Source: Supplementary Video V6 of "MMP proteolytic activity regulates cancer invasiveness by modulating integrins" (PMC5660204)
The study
The authors culture human cancer cell lines on collagen I-coated polyacrylamide gels and use GM6001, a broad-spectrum inhibitor of matrix metalloproteinases (MMPs, enzymes that degrade extracellular matrix), to test what MMP activity does for cell spreading, movement and mechanics.

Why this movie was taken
It is the inhibitor-treated HT-1080 sample of a random 2D motility experiment; companion movies show untreated and DMSO (vehicle) treated cells. Sparsely seeded HT-1080 cells, a highly invasive line, sit on a stiff gel (4.6 kPa) with GM6001 (10 µM in the paper's other assays; dose not restated for this one). Filming began after about 8 h of culture. Single panel, greyscale transmitted light, 20x objective, no fluorescent marker. The coloured dots and lines are overlays from manual cell tracking: each marks one tracked cell and its path so far; the colours report nothing biological and are reused. One frame every 10 min for 3 h (19 frames). Scale bar 50 µm.

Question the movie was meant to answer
How do HT-1080 cells move on a stiff collagen-coated gel when MMP activity is inhibited, in distance and in direction?

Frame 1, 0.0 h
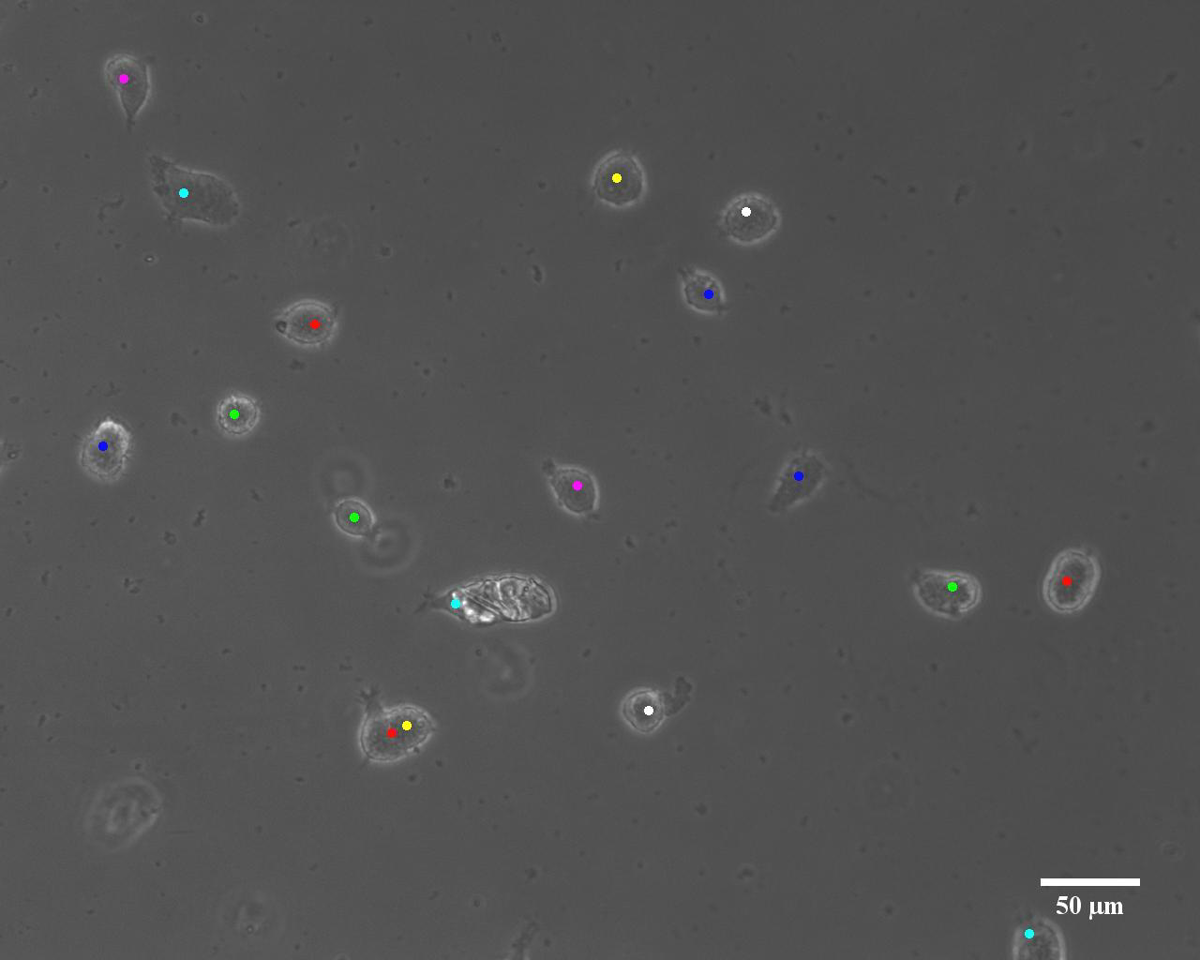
HT-1080 fibrosarcoma cells crawl by pushing out an actin-driven front, gripping collagen I through integrins (mainly α2β1), pulling on those adhesions with myosin II, and releasing the rear. They also make abundant MMPs, notably membrane-anchored MT1-MMP and secreted MMP-2 and MMP-9. GM6001 blocks these by chelating the zinc in their active sites. Polyacrylamide cannot be digested by MMPs, and on a flat surface no matrix blocks the way. An effect here would therefore probably act through cleavage of the thin collagen coat or of surface receptors, altering grip, spreading and traction rather than clearing a path. The test is how far each cell travels and how well it holds a direction.

After about 8 h of culture, most cells are attached but poorly spread. They are compact, round to oval bodies, roughly 20–35 µm across, with bright phase rims that indicate thick cells. Several have a short tapered process, a sign of some polarity, though one still frame cannot tell front from tail. One flatter cell has spread further. A large refractile body with folded internal texture carries thin cytoplasm at its tracked end; it could be a stressed, vacuolated cell, or a live cell clinging to a corpse or inert flake. Two tracked cells share one outline, perhaps recent daughters or touching neighbours. In the companion untreated and DMSO movies most cells are already flat and widely spread in the first frame, so poor spreading goes with the inhibitor in these samples.

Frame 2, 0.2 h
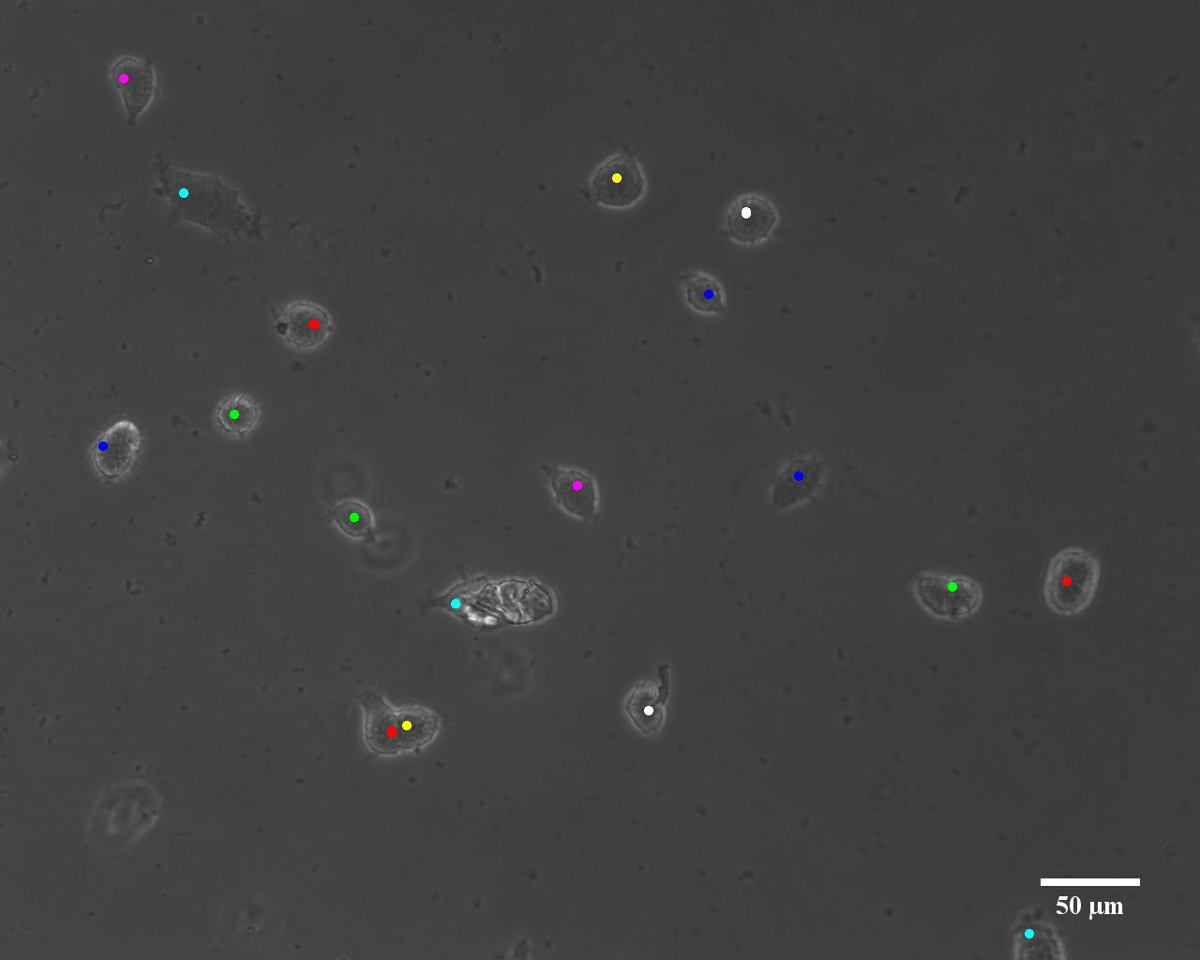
Protrusive activity has outpaced net movement in this first 10 min: cells are extending and reshaping their edges, but few have shifted their bodies. The flatter cell pushes a ragged, thin margin about 10 µm beyond its former blunt end, while its opposite edge draws in slightly. This is probably actin-driven protrusion gripping fresh collagen, so that end is now its likely front. The rounded cell at the far left moves about 5 µm sideways and its bright, irregular cap smooths, perhaps as surface blebs or ruffles are resorbed. Its tracking dot has not yet followed, so the tracks understate motion here.

One small cell swings its long process to a new angle with little body displacement, which suggests the process is only weakly anchored. The two cells sharing an outline now show a notch between them, supporting two touching cells, and one broadens its protrusion. Most others stay compact and in place. GM6001 has therefore not abolished protrusion, but directional persistence cannot be judged yet.

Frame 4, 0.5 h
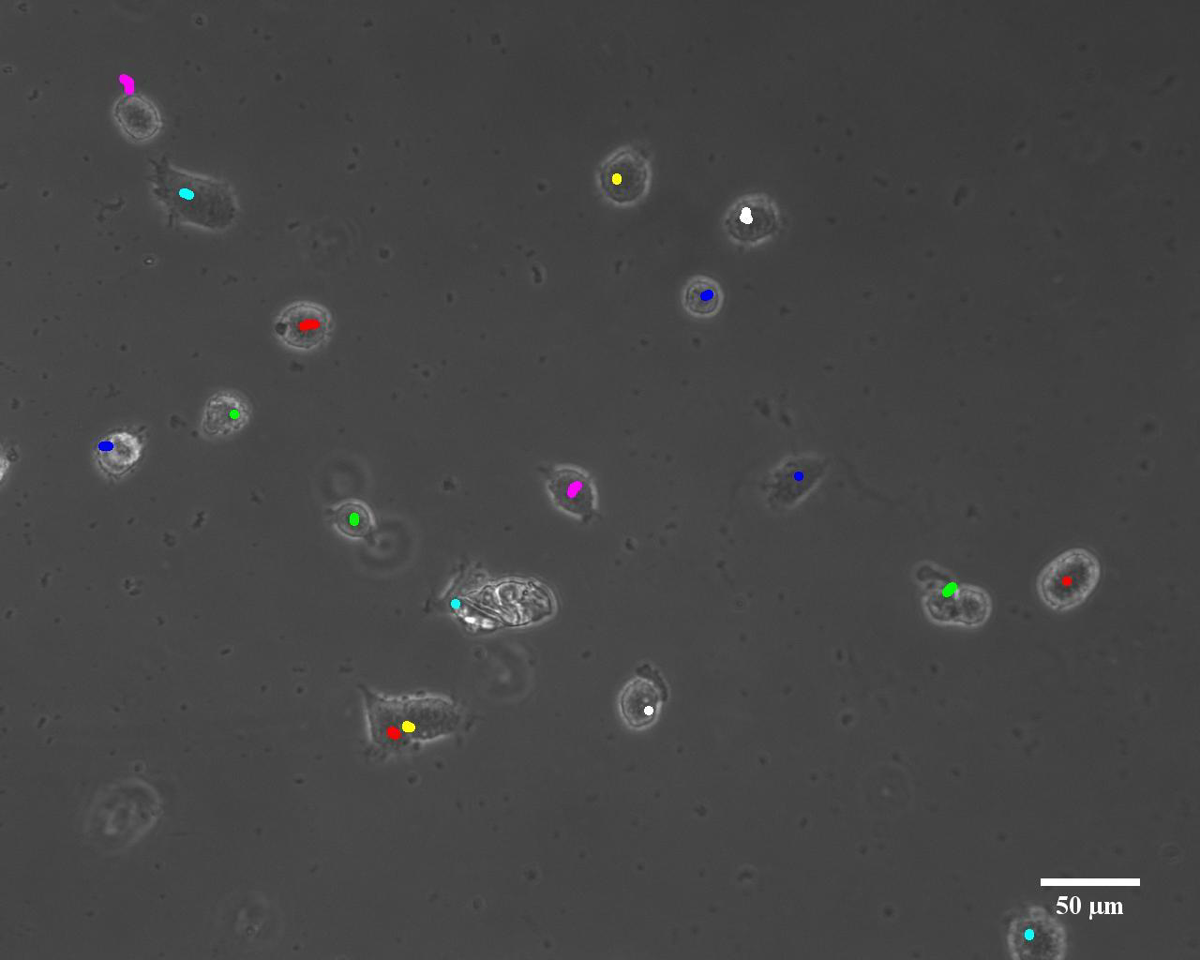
The cells are cycling between spreading and rounding, and a new protrusion rarely becomes a lasting front. The flatter cell held its ragged far margin until about 0.3 h, then withdrew it by roughly 12 µm, leaving a smooth edge. My earlier call that it was the likely front was premature: its adhesions probably never matured enough to resist myosin II pull.

The tapered cell beyond it does travel, moving its body about 15 µm toward and past the tip of its process before rounding. That process was therefore a leading or anchoring point. A small cell near the upper rounded ones also loses its points and rounds up.

The doubly tracked pair instead flattens and widens by about 14 µm, its notch disappearing, so substantial spreading still occurs in GM6001. Near the right edge, one tracked object throws out a finger-like lobe, as a contraction-driven bleb would, while an internal boundary divides the rest into two rounded bodies. It may be two touching cells followed as one, or a single constricting cell. Several tracking dots lag their cells, so paths understate displacement.

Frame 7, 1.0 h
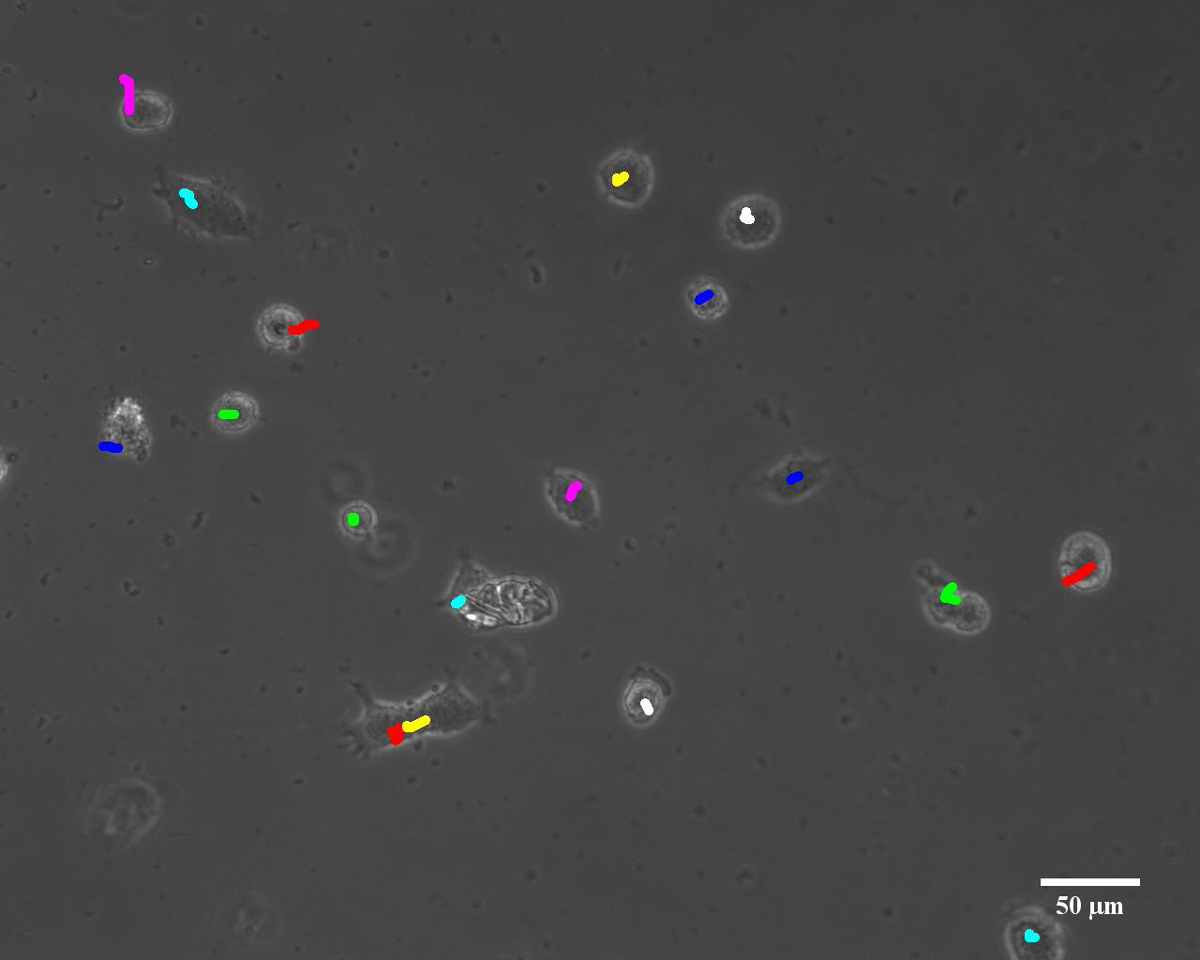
The cells are splitting into two behaviours: well-spread cells make opposed, gripping ends, while rounded ones shift in brief bursts. The doubly tracked pair stretches from about 51 to 69 µm, with ragged protrusions at both ends and a waist between them. One track advances roughly 10 µm while the other stays near its start, so the neighbours are probably pulling in opposite directions, still joined. The flatter cell re-extends its withdrawn end by about 10 µm, so the earlier retraction did not permanently abolish that front.

Two rounded cells jump, the oval one near the right edge by about 15 µm in 20 min and an upper-left one by about 8 µm in 10 min, then stall or slip back slightly, which suggests weak adhesion. The second turns rough while moving and later smooths, consistent with cortical blebbing. The far-left cell abruptly becomes jagged and granular in the last 10 min while its neighbours stay smooth; this could be vigorous blebbing or early death. The two-bodied object near the right edge retracts its finger-like lobe, then re-extends it without separating, as a bleb or weakly anchored protrusion would. The upper rounded cells barely travel.

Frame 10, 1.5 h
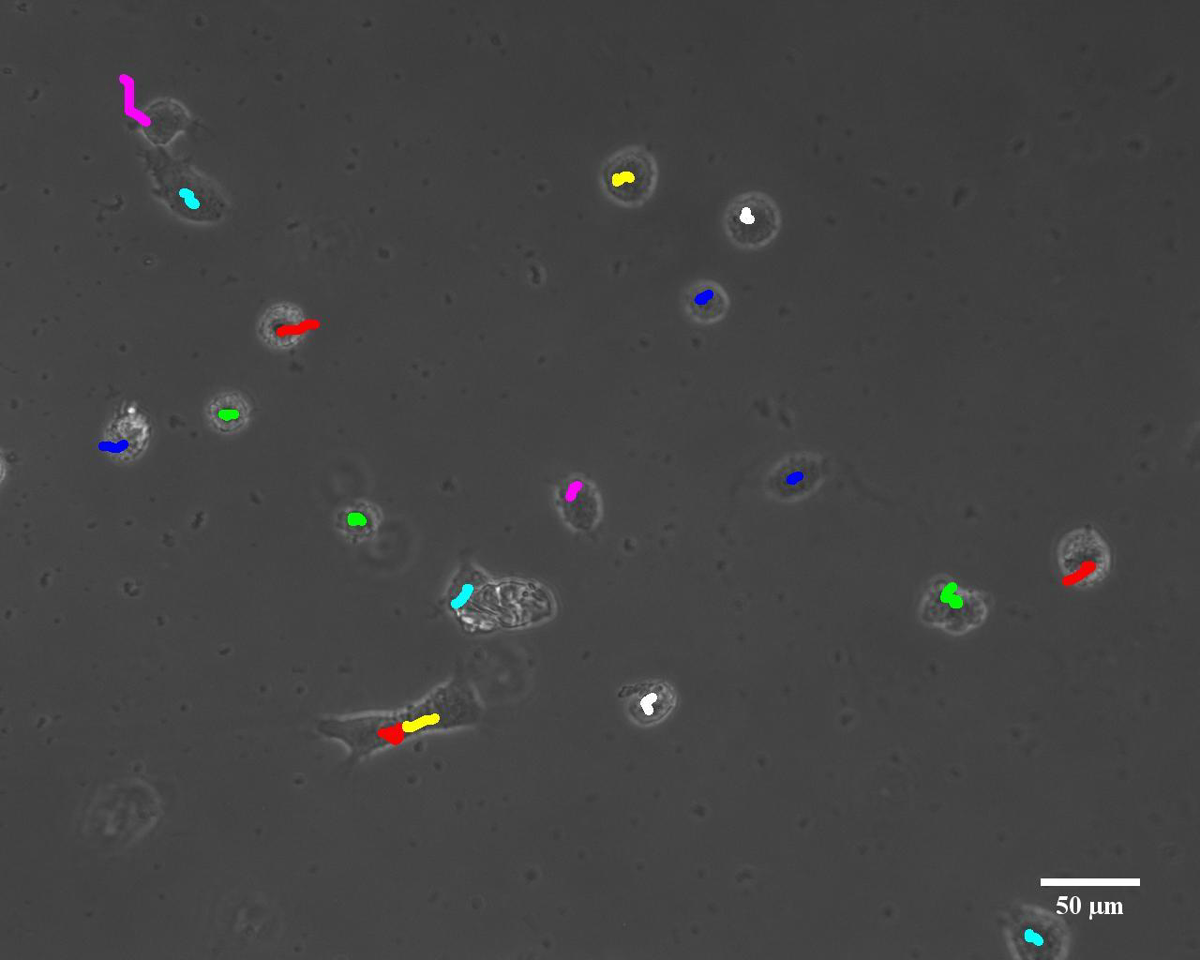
Cells that can grip collagen are now producing the clearest movement, while rounded cells mostly remodel their surfaces in place. The flatter cell abandons the end it had re-extended, drawing it in by about 15 µm from 1.2 h, and instead advances its opposite, persistently ragged end by roughly 10 µm toward its upper neighbour. It has reversed its working front, with the old one now its rear. The neighbour elongates toward it at 1.2 h, they touch by about 1.3 h, and by 1.5 h a narrow neck joins them while the neighbour opens a thin fan to one flank. Short spikes already stood on that flank before contact, so touching may have reinforced a front rather than created one; whether the cells adhere is unclear.

The joined pair lengthens to about 85 µm and its waist thins, supporting opposed traction from anchored ends. It has not separated, so its stretching yields little net travel.

The far-left cell rounds, becomes jagged again, then partly smooths, which favours reversible blebbing over early death. The two-bodied object near the right edge loses its side lobe but forms several bulges by 1.5 h, as expected if myosin-driven cortical pressure outruns adhesion.

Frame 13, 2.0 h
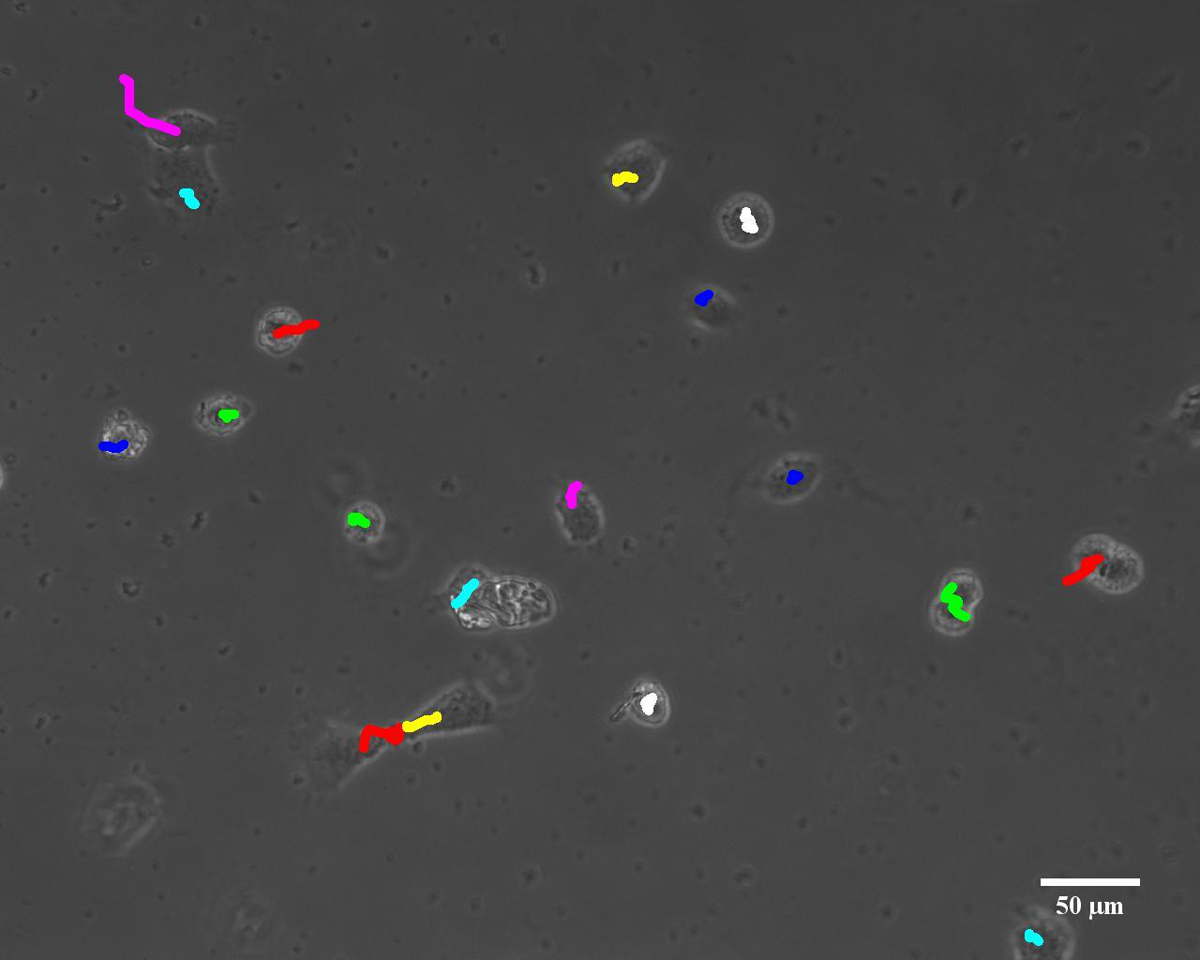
More cells are now gaining grip and spreading, despite GM6001. Two upper cells that had stayed round begin to flatten: one pushes out an angular margin, and the smaller one loses its bright rim as it thins toward one side. Spreading is probably slow or delayed here rather than blocked.

The joined pair lengthens to roughly 95–100 µm. One cell opens a broad, thin fan by 1.8 h and its track moves about 11 µm outward, while the waist narrows to a point, so opposed traction is now yielding real travel. The upper-left cell carries on about 13 µm toward its fanned flank, while the flat cell broadens beneath it and a concave edge forms along their shared side, suggesting tension between adhesions.

The two-bodied object near the right edge shows two near-equal lobes by 1.7 h, is oval at 1.8 h, then shows two lobes again along a different axis. Two rounded cells stuck together and pivoting would look like this, as would one cell with a shifting cortical constriction; a faltering division is less likely. Its neighbour near the edge elongates and furrows by 2.0 h. Its outline alone cannot tell cytokinesis from contraction, and chromosomes are not resolved.

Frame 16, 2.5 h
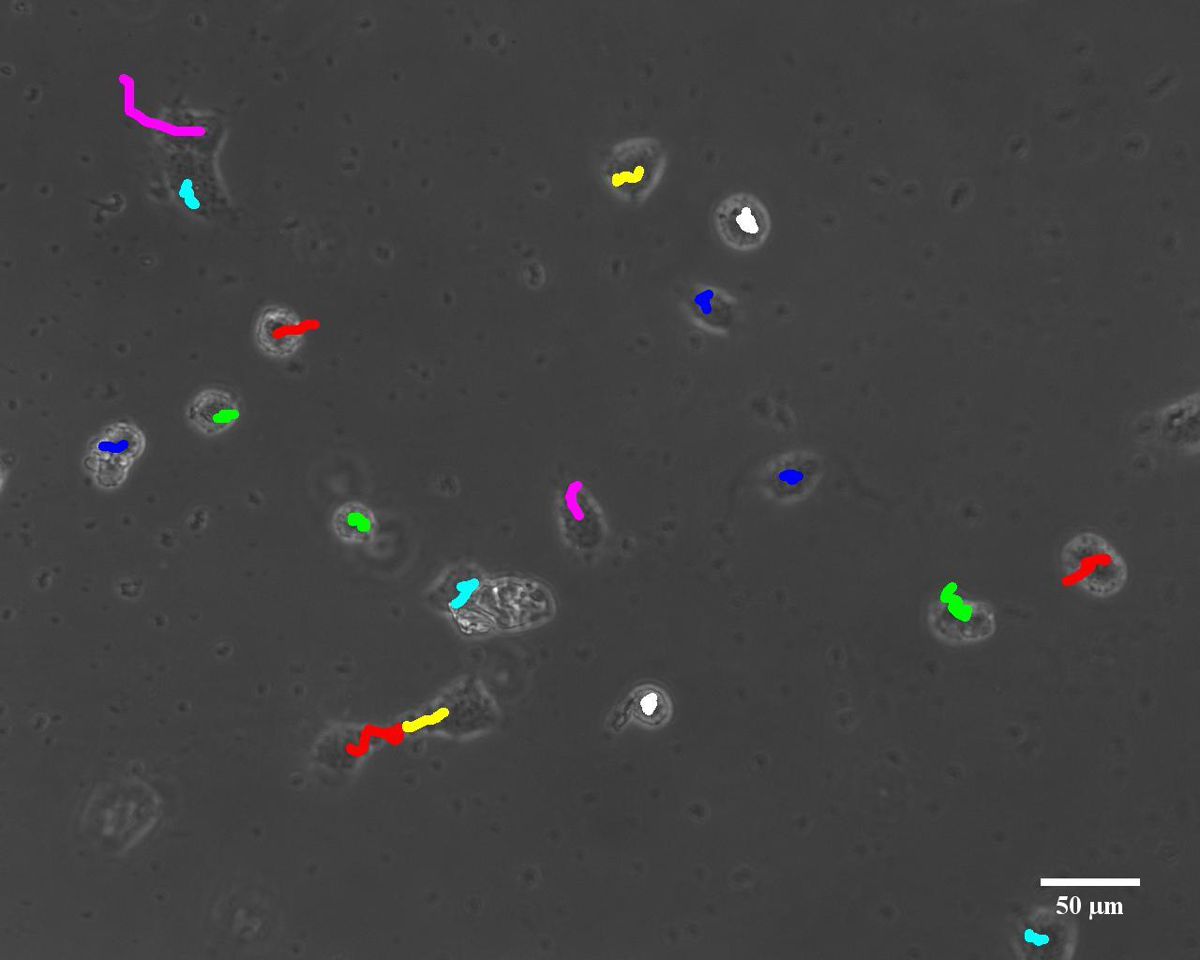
The furrow in the cell near the right edge does not hold, so no division is completed. That cell rounds up by 2.2 h and afterwards keeps only a shallow notch, which fits cortical contraction, though furrow regression remains possible. The two-bodied object beside it compacts at 2.2 h, shows two lobes again at 2.3 h and is broad and bean-like at 2.5 h, still without parting. The far-left cell pushes out a cluster of smooth blebs by 2.5 h with little net travel, probably because cortical pressure is not coupled to firm adhesion.

Anchored cells do most of the moving. The upper-left cell's track advances about 10 µm by 2.3 h and the cell thins, while the concave edge spanning it and the flat cell persists, as expected under tension. In the stretched pair, the outer fan draws in as that cell's body moves about 7 µm outward, so protrusion is being converted into travel. An untracked cell already at the edge of the field pushes a thin margin about 15 µm forward while its body follows by about 8 µm. The two upper cells keep spreading until about 2.3 h, then hold, which again points to delayed rather than blocked adhesion.

